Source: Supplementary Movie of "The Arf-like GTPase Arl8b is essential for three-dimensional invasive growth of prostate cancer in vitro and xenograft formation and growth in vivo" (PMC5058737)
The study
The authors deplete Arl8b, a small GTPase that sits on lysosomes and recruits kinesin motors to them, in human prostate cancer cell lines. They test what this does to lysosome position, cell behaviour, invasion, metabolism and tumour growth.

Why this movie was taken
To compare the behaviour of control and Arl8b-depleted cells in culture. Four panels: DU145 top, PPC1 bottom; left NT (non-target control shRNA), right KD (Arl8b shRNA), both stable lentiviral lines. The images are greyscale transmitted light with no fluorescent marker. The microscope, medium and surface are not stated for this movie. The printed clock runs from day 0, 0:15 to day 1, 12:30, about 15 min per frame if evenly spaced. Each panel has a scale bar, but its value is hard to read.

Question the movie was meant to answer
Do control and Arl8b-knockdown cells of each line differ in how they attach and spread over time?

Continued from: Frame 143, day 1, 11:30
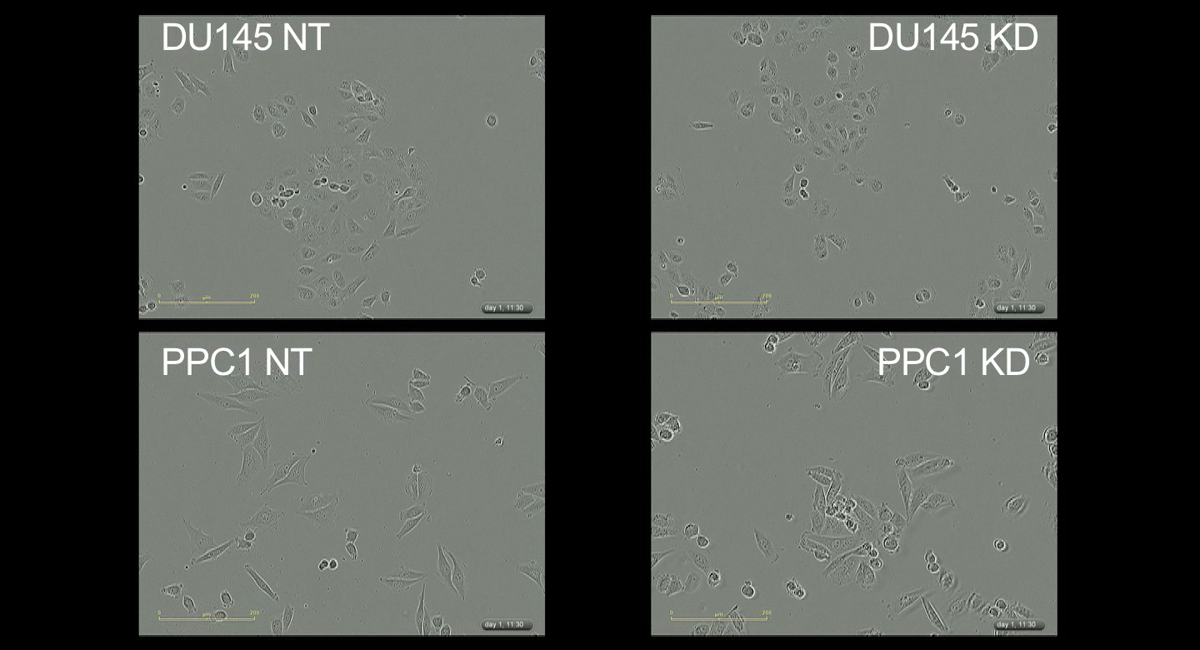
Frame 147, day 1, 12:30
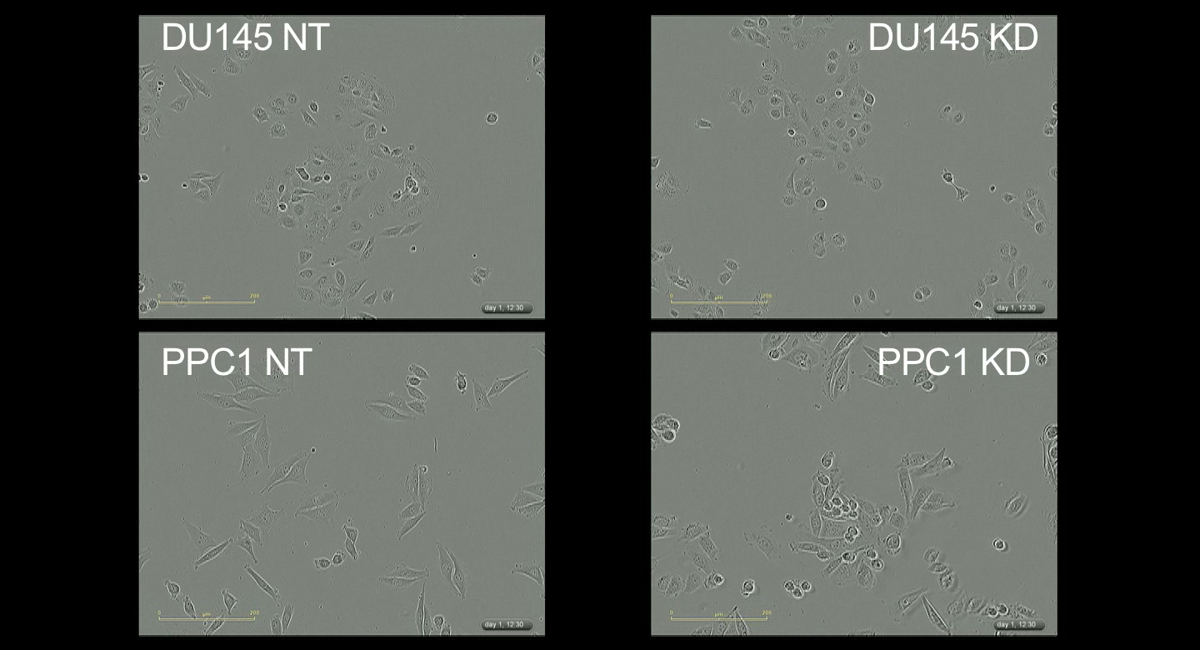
By the end of the movie, both genotypes contain anchored cells that round, divide and regain grip, and depletion still leaves more loose cells in PPC1. In DU145 knockdown, a lens-shaped cell at lower left rounds by 11:45, is doubled by 12:00 and is flattening by 12:30. The doublet below the central patch also spreads. The ragged cluster opens into a round body and a triangular one joined by a thin strand. A lingering intercellular bridge is possible after all, but so is a retraction fibre.

Two round PPC1 knockdown cells at left spread within 15–30 minutes. They are probably sisters, since a single sphere stood in their place at 11:00, so this is post-mitotic recovery rather than late first attachment. A pair at the upper edge develops broad skirts by 12:15. The aggregate's margin also partly reverses: its upper cells round, and a lower spindle contracts to a compact body by 12:30, through weak adhesion or mitotic entry. Its core persists.

PPC1 control doublets respread, while DU145 controls gain rounded cells along the patch's right edge. Delayed, less stable first attachment remains the best reading, though viability and seeding differences are unresolved.

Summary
Settling prostate cancer cells must convert a round, contractile cortex into a spread shape, probably through integrin binding, actin protrusion and adhesion maturation. At 0:16 nearly all cells in all four populations were round. DU145 controls began flattening by 0:46 and formed a thin patch by 7:30. About half of PPC1 controls were tapered or angular by then, and some were already dividing. Arl8b-depleted cells lagged: many DU145 and most PPC1 cells were still compact at 7:30. Depleted DU145 cells had largely flattened by 22:30, while PPC1 knockdown stayed split between polarised and round cells. Single blank frames at 5:30 and 16:45 were lost focus.

Anchored cells of both genotypes repeatedly rounded, divided and respread, often within about an hour: depleted DU145 from about day 0, 7:00 and depleted PPC1 from about 13:30. A large aggregate of depleted PPC1 cells appeared by day 1, 0:45 as the fields shifted. Cells in it flattened from about 7:00, first in the lower lobe and then around the upper rim. At 12:30 many depleted PPC1 cells were spread, but round ones persisted.

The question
Partly. Depleted cells of both lines spread more slowly than their controls, most clearly at 2:16 to 7:30. At 4:15 roughly half of separately outlined DU145 knockdown cells or clumps were single round cells, against about a fifth in controls; by 15:15 the figure was about a tenth in both, though depleted cells stayed somewhat more refractile. In PPC1 the difference lasts longer, with round, sometimes drifting cells still present at day 1, 4:00 and 12:30, yet many depleted cells do spread, polarise and divide. This fits delayed, less stable first attachment rather than an inability to spread.

The movie shows one field per condition, with unequal densities, field shifts, variable focus and possible dying cells. Loose round cells also cross the control fields now and then. It does not separate weak adhesion from poor viability, and unlabelled lysosomes leave the mechanism untested.

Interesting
1. Depleted cells respread quickly after mitosis despite slow first spreading. In other cells, daughters respread along retraction fibres left by the mother [PMC7614879]; such retained contacts or deposited matrix may bypass the Arl8b-sensitive step, although dividing cells may simply be the best-attached ones. The pattern is fairly sure, the cause is not. Test: measure spreading after replating and after mitosis in the same tracked cells, on plain and matrix-coated surfaces, with labelled integrins.

2. Depleted PPC1 cells follow two courses, early anchorage or prolonged roundness. Uneven knockdown, variable adhesion or cell death could explain this. The split is clear; the explanation is a guess. Test: stain Arl8b, lysosomes and death markers after tracking, and add an shRNA-resistant Arl8b rescue.

3. The PPC1 aggregate opens at its margin into flat cells, some of which later contract, around a persistent round core. Mutual adhesion may compete with substrate grip, or viable cells may be escaping a dying core. Moderate confidence in the behaviour, low in the cause. Test: block cadherins or myosin, with a viability dye.

